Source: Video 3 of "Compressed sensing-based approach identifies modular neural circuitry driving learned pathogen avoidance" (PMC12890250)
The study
The authors place adult C. elegans on small lawns of the pathogenic bacterium Pseudomonas aeruginosa PA14, film them for many hours, and ask how exposure affects their behaviour towards the lawn and which neurons are involved.

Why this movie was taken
It is one of three clips of the lawn assay, taken 2, 8 and 14 hours into the assay; this is the 14-hour clip. In the standard assay, 10 one-day-old adult hermaphrodites, raised on E. coli OP50, are put on a lawn grown from a 5 µL drop on an NGM agar plate. A ring of filter paper surrounds the lawn to keep worms from reaching the plate edge. The lawn is PA14 according to the text; the caption names neither bacterium nor worm strain (probably wild type). Single panel, greyscale, no fluorescent marker; the lawn is the round grey disc in the centre. The assay was imaged at 3 frames per second; the playback sampling of this file is not stated. The printed clock runs from 0.0 to 30.0 min, counted within this clip. No scale bar.

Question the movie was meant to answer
At this stage of the assay, where are the worms relative to the lawn, and what do they do when they meet its edge?

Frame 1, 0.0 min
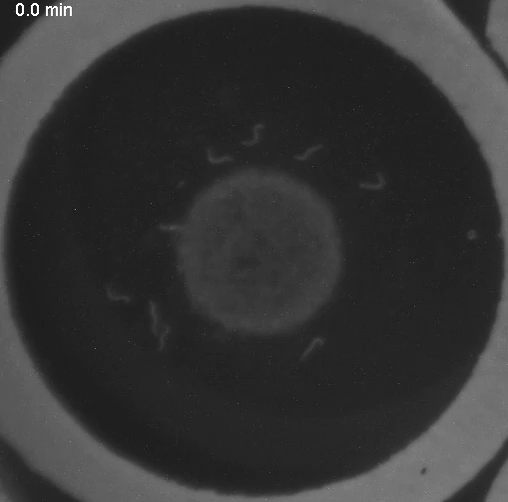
Adult C. elegans crawl by passing dorsoventral bends along the body, and their head sensory neurons sample bacterial odours, metabolites and oxygen as they forage. A lawn is normally food, and worms that reach its edge usually enter and stay. From other work, PA14 attracts naive worms at first, but over hours its metabolites, toxins and colonisation of the gut engage neuronal and intestinal signals, and the animals leave the lawn. The assay asks how long exposure changes two separable decisions: leaving the bacteria, and going back in when the edge is met again.

At 14 hours the worms are in an off-lawn state. I count about nine adults, two of them touching or overlapping, and none lies clearly within the lawn, though a worm there would have little contrast against the bacteria. They have not scattered to the filter-paper barrier. Most sit within about one lawn radius of the edge, so they probably still sense the bacteria or keep returning to them. Their curved postures fit active crawling, but one frame cannot show movement. One worm has an end at the lawn margin; whether it is entering, leaving or about to reverse is undecided, and that encounter is the one to follow.

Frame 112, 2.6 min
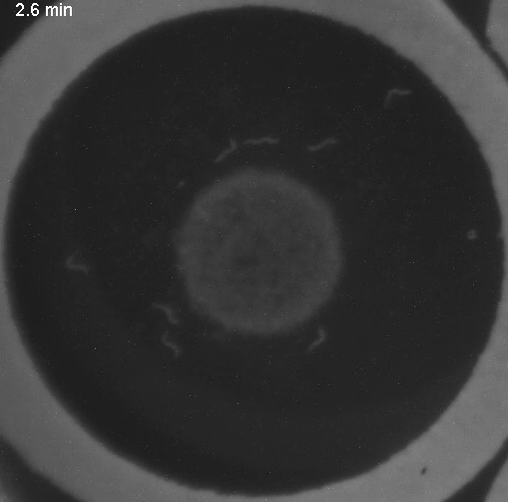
The worm at the lawn margin goes in, so aversion at 14 hours is not absolute, but its visit is shallow. It hardly advances until about 0.6 min, then slides under the edge by about 1.2 min, leaving eight worms visible outside. The bacteria mask most of its contrast, yet it stays faintly detectable just inside the margin, where it shifts little and never reaches deeper than about one body length. I cannot tell which end leads. A worm that hesitates at the edge and then stops just inside it fits weak attraction opposed by aversive cues, though slow feeding at the dense rim would look the same.

The other eight stay off the lawn, and none makes a clear approach to the edge. Six shift by only a body length or so while changing posture, so they are alive and moving but going nowhere. Healthy adults off food typically cover many body lengths in this time. Prolonged infection or toxin exposure has probably slowed them, although brief back-and-forth movements could also keep them local. The other two move outward: one bends sharply into a U before heading toward the barrier, the other drifts away on the opposite side. Their movement fits leaving or roaming, but neither had just touched the lawn.

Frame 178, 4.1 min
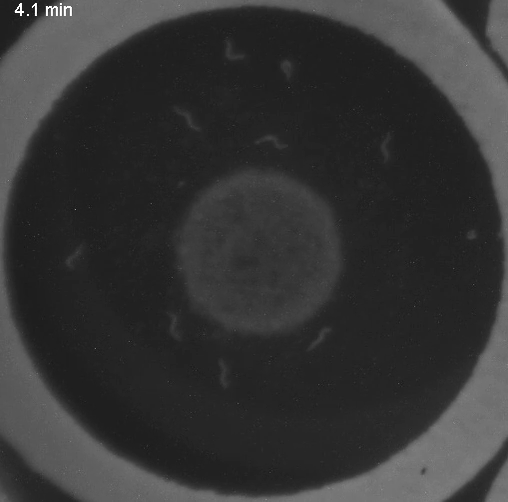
The lawn visit ends, so entry did not lead to staying. The same worm, followed faintly inside the margin, brings an end out at about 2.7–2.8 min, roughly a body length round the rim from where it went in. It curls at the edge at 3.0–3.1 min, is clear by 3.2 min and is about one and a half body lengths away by 4.1 min, so nine adults are off the lawn again. It was fully under the edge for only about a minute and a half and never went deep. Such a brief, shallow visit suggests that contact with PA14 cues rapidly restored the drive to leave; the curl may be a reorienting turn, but which end leads is unclear.

Two worms that had lingered near the lawn now crawl outward by two to three body lengths, so my earlier suggestion of slowing by infection needs softening: at least some were pausing or dwelling. Two others curl tightly and set off on new courses, one outward and one partly back inward, consistent with reorientation during search. The rest stay local. None of the eight already outside enters.

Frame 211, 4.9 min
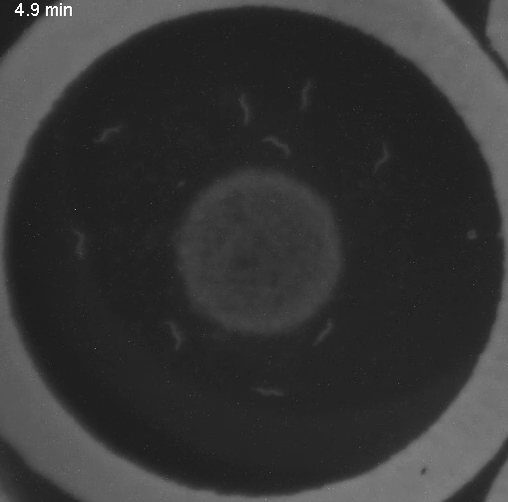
The worms steer off the lawn by runs punctuated by sharp turns, and these turns now carry some of them back toward the bacteria. Three worms fold tightly and come out on new courses. One that had been bent near the barrier straightens, curls again, then crawls inward by about two body lengths. Its neighbour curls twice before drifting about one body length inward, and the third, on the opposite side of the lawn, folds into a compact shape and leaves across its former path. These look like omega turns, in which, from other work, head and neck motor circuits drive deep bends that reorient the animal. The inward runs could be attraction to bacterial cues or simply chance search.

The worm that has just left the lawn changes heading and moves a further two and a half body lengths or so, ending about three from the edge, so its departure is growing into a sustained retreat. The other five mostly stay local, including three within a body length of the edge that do not touch it. All nine remain outside, so there is no new edge encounter to test re-entry.

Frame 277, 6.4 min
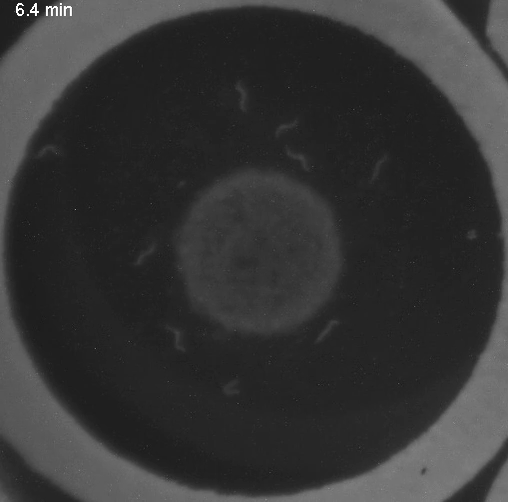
The worms come close to the bacteria without making contact, so the lawn edge is approached but not tested in this interval. One worm crawls about two body lengths inward by 5.6 min, then stays within roughly a body length of the margin for the rest of the interval. On another side, one worm creeps to about a third of a body length from the edge by 6.1 min and stops advancing; its neighbour comes inward by about one body length and also lingers. They may be sensing aversive odours or metabolites in the agar, but ordinary pauses would look the same.

The rapid start and long stall show that movement comes in bouts, so small net displacement alone does not mean a worm cannot crawl, although illness could still shorten the bouts.

Elsewhere, the worm that left the lawn bends repeatedly on its way out to the filter barrier and curves there by about 6 min. Three minutes after contact with PA14 it is as far from the bacteria as the arena allows, which fits a lasting drive to leave, though undirected roaming would also end at the barrier. Another reverses its direction of travel, then folds tightly, resembling a reversal followed by an omega turn. The remaining four mostly stay local; all nine remain outside.

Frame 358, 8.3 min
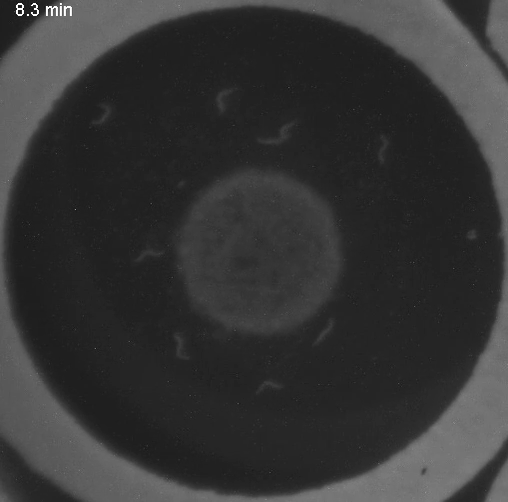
The worms still move in short bouts that rarely become sustained travel, so the off-lawn group holds steady without settling back on the bacteria. The worm that had reached the barrier crawls along it and inward by about two body lengths until 7.3 min, then retraces part of that path and bends. Another moves outward, then comes back about one body length between 8.0 and 8.3 min. Such changes of direction fit reversals during local search, and show that worms which go outward can return without entering.

Near the lawn, one worm points an end toward the bacteria, bringing it to about a fifth of a body length from the margin near 7.8 min, but does not visibly touch it and draws back slightly. Another backs off by about half a body length from the edge and repeatedly touches its neighbour; body contact can itself trigger reversals, so this retreat need not be caused by PA14. The folded worm opens out, shifts about one body length sideways, then stalls. The rest barely move. All nine stay outside, again without a clear edge encounter.

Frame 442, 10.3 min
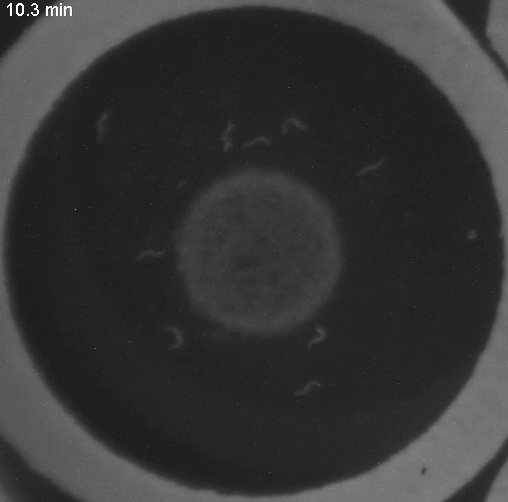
The off-lawn worms are still drawn back toward the bacteria, but their approaches end before contact. The outermost worm above the lawn edges outward, folds compactly near 9.3 min, opens onto a new course and crawls inward by about two body lengths within roughly half a minute, then slows about one body length from the margin. Another folds at about 8.9 min and moves inward by about one body length before slowing too. Omega-like turns have redirected both. From other work, worms bias such turns by whether attractive or aversive odour is rising or falling, so these stops could reflect mixed PA14 cues; they could also be ordinary bout endings.

The touching pair overlaps, then separates by 9.3 min, so contact was brief rather than lasting clumping; their identities are uncertain afterward. A worm farther out stays local until 9.6 min, then turns and runs along the lawn's flank rather than toward it. Two others remain within half a body length of the edge, one almost motionless, possibly quiescent or weakened. All nine stay outside.

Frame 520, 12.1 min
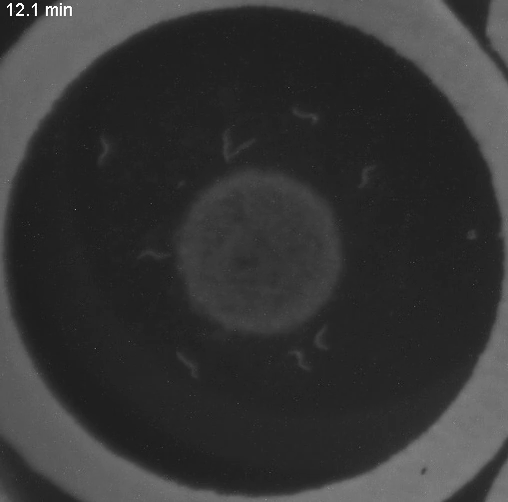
The off-lawn worms keep turning without committing to the bacteria, so the standoff at the edge continues: nine adults remain outside and none clearly enters. The worm below the lawn folds tightly at about 10.9 and 11.2 min, then crawls inward by roughly one body length and stalls short of the edge. Another, above the lawn, curls twice with little net travel. These omega-like turns change heading but need not produce a sustained run.

The two worms closest to the margin are the most informative. One shuttles back and forth by a fraction of a body length, bringing an end almost to the edge near 11.2 min. The other extends near the edge, then bends and pulls back slightly by 12.1 min. Both move, which weakens the earlier idea of quiescence. Brief reversals near PA14 cues could explain this, but contact with the bacteria is unresolved and the retreating worm also has a neighbour close by.

Elsewhere, one worm drifts outward and two meet end to end.

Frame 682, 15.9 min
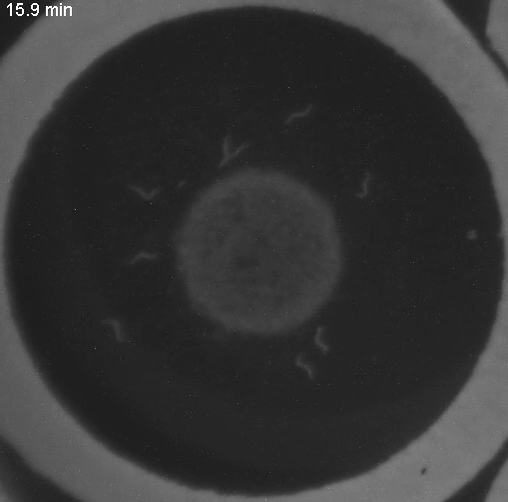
The off-lawn worms can still run, but most hold position, which points to control of when they move as well as any sickness. The worm below and to one side of the lawn bends sharply by 12.7 min, then covers about three body lengths along the lawn's flank by 13.3 min. That displacement needs an effective motor system. It curls into a compact ball at 14.0 min and then only shuttles locally, so the omega-like turn ends the run rather than launching another.

The outlying worm on the same side stays put until 13.3 min, then travels about two body lengths inward, bending into a U on the way, and slows roughly one body length from the edge. The worm nearest that edge backs off, advances again by 15.2 min and retreats slightly. Alternating attraction and avoidance could cause this, as could spontaneous reversals.

Two neighbours separate and touch again, one bringing an end close to the lawn. The others mainly bend or reorient locally. All nine remain outside, without clear contact with the bacteria.

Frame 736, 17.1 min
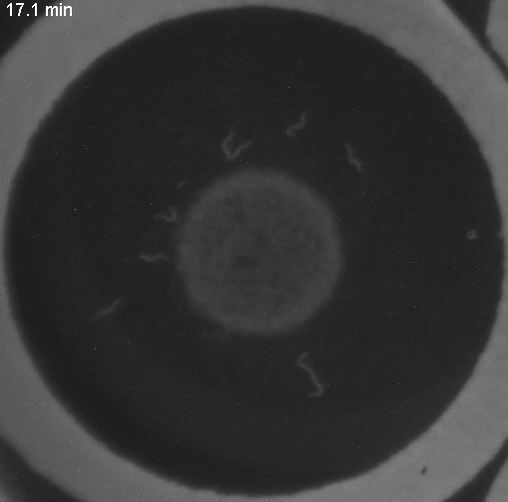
The worms now make their most direct edge test since the early visit, and it again ends outside the bacteria. A worm beside the lawn turns sharply between 16.5 and 16.7 min, crawls about one body length inward, and brings an end to or almost to the margin by 16.9 min. By 17.1 min it has hooked back on itself rather than sliding in. That rapid change fits head sensory neurons detecting PA14 cues and triggering a reversal and turn, but contact is unresolved, the leading end is unclear, and a chance turn remains possible.

On the opposite flank, another worm brings an end very close to the edge at 16.1 min, then withdraws. It next meets its outer neighbour; the two tangle by 16.9 min and lie end to end, farther out, at 17.1 min. Since the withdrawal precedes the overlap, body contact is less likely to have caused it.

A third worm advances to within half a body length, then stalls. The others shift locally, and all nine remain outside.

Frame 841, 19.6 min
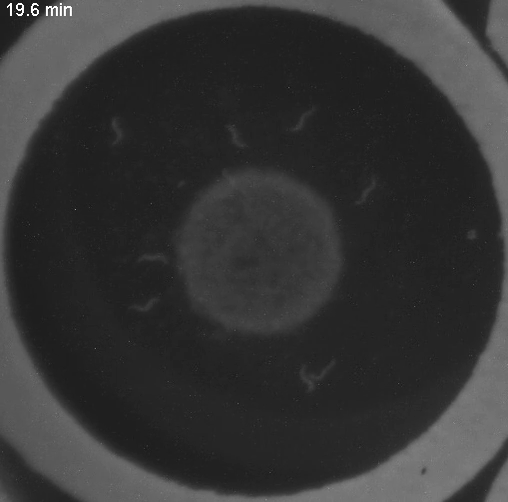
Worms at the edge make opposite choices within about two minutes: one runs away, another goes in. The worm that had hooked back beside the lawn at 17.1 min runs straight out, two body lengths from the edge by 17.5 min and about three by 18.0 min. It then stays out, bending locally. It can be followed back as the animal that visited the lawn in the first three minutes, so this is its second departure. The outward run makes a reversal-and-turn escape from aversive PA14 cues more likely than a chance bend.

The entrant comes from the pair above the lawn that has touched on and off since about 12 min, not from the two that tangled on the opposite flank. It straightens toward the lawn, brings an end to the margin at 18.4–18.7 min and slides in at about 19.0 min, leaving eight outside. It stays faintly detectable within about one body length of the edge, and at 19.5–19.6 min an end already shows at the margin again. Aversion therefore looks like a shifting balance rather than a fixed block, perhaps set by each animal's infection, hunger or recent experience.

Another worm moves inward by about one body length and stalls short of the edge; the tangled pair separates and overlaps again, and the others stay mostly local.

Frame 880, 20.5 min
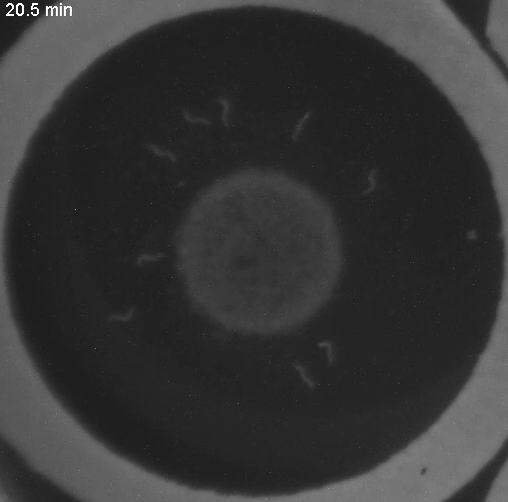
The second lawn visit also ends quickly, so entry again fails to become feeding residence. The faint streak at the margin was the recent entrant on its way out: it hooks at the edge through 19.8 min, is mostly outside but still touching the bacteria at 20.0–20.2 min, then folds into a U just clear of them by 20.3 min. By 20.5 min it has straightened and run more than a body length outward, so nine adults are outside again. It remained faintly detectable throughout, fully under the edge for only about half a minute and never deeper than about one body length, so entrant and leaver are the same animal.

The slow exit, omega-like turn and fast run repeat the earlier departure. Contact with PA14 may re-engage a learned or infection-driven avoidance state, overriding the attraction that permitted entry. From other work, backward crawling is part of learned avoidance of this pathogen (PMC9548130), but head and tail cannot be told apart here. The brisk run argues against severe motor failure in this animal.

Away from the margin, the early visitor folds and runs inward by over a body length, then slows short of the bacteria. A worm beside the exit point moves outward by about a body length as the leaver emerges, without touching the edge itself.

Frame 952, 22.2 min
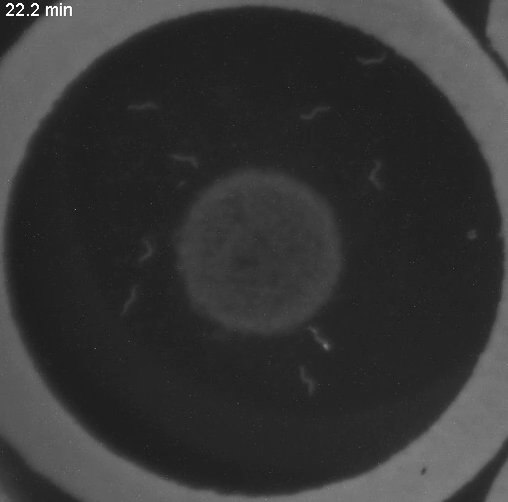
The worm that has just left the bacteria turns its exit into the longest sustained run of the clip so far, so contact with the lawn is followed by dispersal rather than a return to dwelling. After clearing the edge at 20.3 min it keeps crawling outward until about 20.9 min, folds tightly at 21.0 min and emerges on a new course. It then covers nearly six body lengths in little over a minute, passing its former partner and reaching the barrier. The early visitor likewise ended at the barrier within about three minutes of leaving. The sequence fits a lasting avoidance state triggered by PA14, though two cases do not exclude spontaneous roaming. It further weakens any idea of uniform motor failure.

At the margin, one worm brings an end to about a tenth of a body length from the lawn at 20.6 min and close again at 21.0 min, then withdraws and hooks tightly by about 21.9 min. Another unfolds toward the edge and shuttles just outside it. Both fit sensing of aversive cues at or before contact, though chance reversals remain possible. A third moves inward by over half a body length, another drifts outward by about one and a half, and all nine remain outside.

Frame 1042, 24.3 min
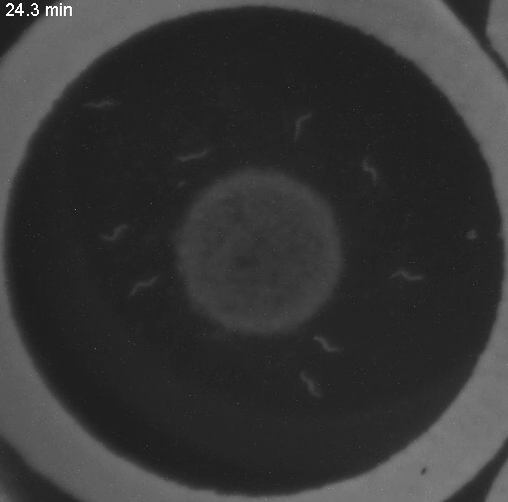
Roaming persists in the worm that left the lawn: from the filter paper it runs about seven body lengths around the outer flank of the lawn by 23.6 min, with one slower stretch near 23.0 min. This exceeds its previous run, which I called the longest. It then bends, moves inward by under one body length and stalls about one and a half body lengths from the bacteria. Its roaming thus lasts about three minutes beyond contact with PA14 before it dwells again. It passed a local neighbour without visible contact and went on, so its state probably reflects its own recent experience or internal roaming control more than shared local cues.

Beside the lawn, the hooked worm opens outward and moves about one and a half body lengths away by 23.9 min, then edges back. It is the one that drew back from the margin after 21.0 min, so this completes a retreat and turn, consistent with aversive sensing, though a spontaneous reorientation is possible.

An outlying worm bends and drifts outward; two others fold and open onto new courses without reaching the edge. All nine remain outside.

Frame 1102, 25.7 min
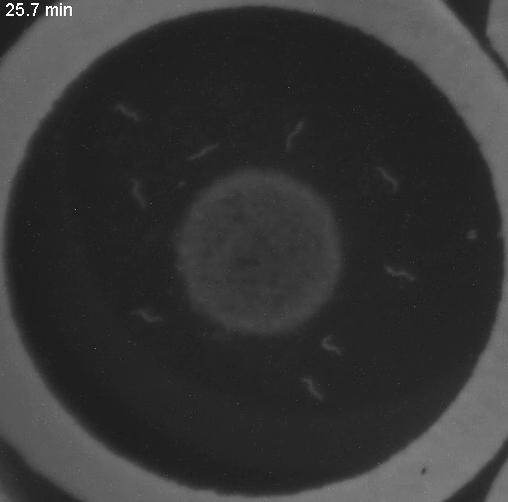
The worms return to local dwelling after the last burst of roaming: no animal repeats the long run, and none ends more than about one and a half body lengths from where it was. Much of their effort goes into turning. The animal low on the lawn's flank shows a full reorientation: from about 0.6 body length off the margin at 24.3 min it moves outward by about one body length, curls tightly near 25.2–25.3 min, then heads partly back toward the bacteria. That sequence fits a reversal followed by an omega turn. It began close to the edge but without contact, so airborne or diffused PA14 cues could have triggered it, as could a spontaneous reversal. Another worm holds a deep bend from 24.7 to 25.4 min, then straightens onto an outward course.

The outlying worm drifts inward by just under one body length, while its neighbour bends repeatedly before running along the flank. Weak, diffusing bacterial cues could keep both nearby, though undirected search is equally possible. Closer in, one worm hooks back from about half a body length off the margin. All nine remain outside, so re-entry is not tested here.

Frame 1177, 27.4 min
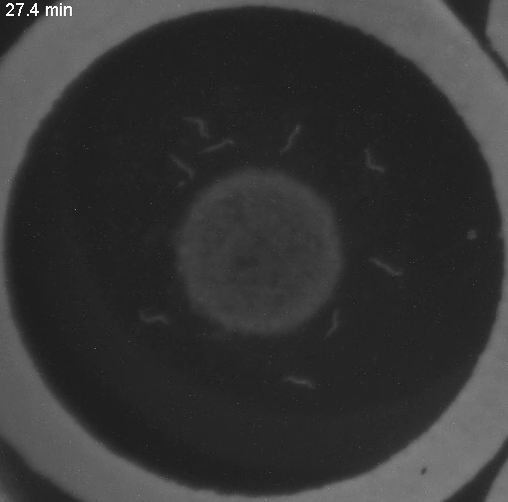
Runs restart, and turning feeds several of them: the worms gather nearer the bacteria on one flank but still do not enter. The outlying worm curls into a ball at 25.9 min while its inner companion bends into a C. The outer one opens inward and the two overlap at about 26.1 min; by 26.2 min one is back outward and the other has run toward the lawn, stalling about half a body length from the margin. Body contact may have sent them apart, though which is which afterward is uncertain. The inner worm then meets a third animal end to end. The outer one drifts farther out, bends sharply near 26.9 min and runs over two body lengths inward in about half a minute, reaching the same group more than a body length from the edge. The dwelling I described last time was therefore only a lull.

Across the lawn, another worm folds, comes within about 0.7 body length of the bacteria by 26.4 min, then backs away and curls again at 27.1 min. This fits a reversal and omega-like turn, with aversive odour or a spontaneous reversal equally possible without contact. The worm that had hooked just off the margin hooks again, then advances to about half a body length from the edge. All nine remain outside.

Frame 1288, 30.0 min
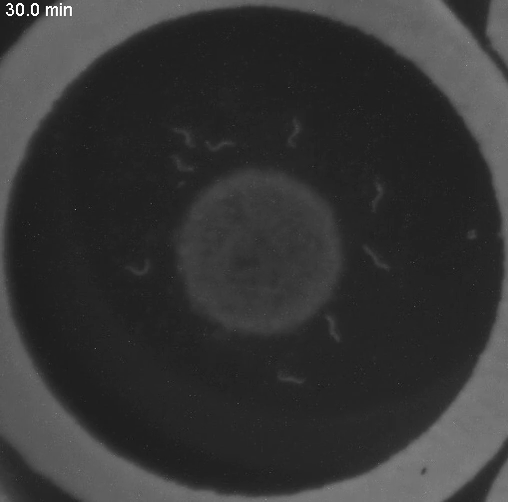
The off-lawn state holds to the end, but the edge is tested once more. On one flank a worm curls at 28.1–28.3 min, runs over a body length along the lawn and turns in, bringing an end to the margin at 29.4–29.5 min. Within seconds it draws back, and by 30.0 min it has hooked about 0.8 body length away. Whether it touched bacteria is unresolved, but the rapid withdrawal fits attraction opposed by aversive PA14 cues; spontaneous turning remains possible. On the opposite side, the worm that had hooked just off the margin points an end almost to the edge near 28.9 and 29.4 min and also eases back. All nine adults remain outside.

Another worm runs into two neighbours at 28.2–28.5 min and backs off by about a body length, perhaps a touch-evoked reversal. The worm across the lawn that had curled at 27.1 min moves about a body length along the flank, then dwells; the rest shift locally.

Overall, worms at 14 hours linger near the lawn, mostly stop short of it, and leave soon after two brief, shallow entries. This suggests reduced re-entry plus rapid leaving, but the clip cannot show whether learning, infection or particular neurons cause it.

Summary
*C. elegans* forages with head sensory neurons that detect bacterial odours, metabolites and oxygen, and motor circuits that mix runs, pauses, reversals and deep turns. From other work, PA14 initially attracts worms, but infection and bloating of the gut later drive avoidance and aversive learning (PMC6884406). Here, at 14 hours, eight visible adults start outside the lawn and a ninth straddles its edge; all nine end outside. The ninth slid in by about 1.2 min and came out at 2.7–3.2 min. Another entered at about 19.0 min, was clear by 20.3 min and ran outward. Both stayed faintly detectable within about one body length of the edge, so each leaver was the entrant. Both then travelled to the barrier within about three minutes, the second running another seven body lengths by 23.6 min, so motor failure was not uniform. Between and after these visits, worms often approached and stopped or withdrew at or near the edge, as at 16.9–17.1 and 29.4–30.0 min. Most alternated local dwelling with sharp turns and short runs. The group lingered near the bacteria rather than scattering, fitting attraction opposed by aversion.

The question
Where worms are is answered clearly: the visible adults are almost all outside, many within about one lawn radius, as at 0.0, 6.4, 15.9, 22.2 and 30.0 min. No moving tenth worm appears inside; a motionless one cannot be excluded. What they do at the edge is answered partly. Two entered shallowly and soon left (0.0–3.2 and 18.4–20.3 min); other approaches ended at or near the edge, including 16.1, 16.9, 20.6 and 29.5 min. The early visitor retreated when it met the edge again at 16.9 min. Re-entry thus appears infrequent and brief, but contact and leading end are often unclear. The companion clips, apparently of the same plate, show most worms on the lawn at 2 hours and a mix of lawn, edge and outside at 8 hours, so position shifts outward with time; one plate cannot distinguish learning from infection.

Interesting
1. Worms often stop within a body length of the bacteria, several at a fifth or less. They may sense odours or diffused metabolites at or before contact, though ordinary bout endings could look similar. Confidence: moderate for the pattern, low for the cause. Compare stopping distances around PA14, metabolite mutants, OP50 and mock lawns, using higher magnification to identify heads.

2. Dwelling and roaming coexist: one adult stays within about a body length of one spot beside the lawn from about 6 to 22 min, while another covers some thirteen body lengths between 21.0 and 23.6 min. Individuals may differ in infection, hunger or recent contact with bacteria. Confidence: moderate for heterogeneity, low for its cause. Track marked worms, then measure fluorescent PA14 in each gut.

3. Both exits were slow at the margin, passed through a curl or deep turn and ended at the barrier. Leaving may have two phases: hesitation, then a committed escape that outlasts contact. Confidence: low, from two examples. Align speed and heading to many exits, and compare with runs not preceded by contact, with calcium imaging or silencing of reversal and turning neurons.

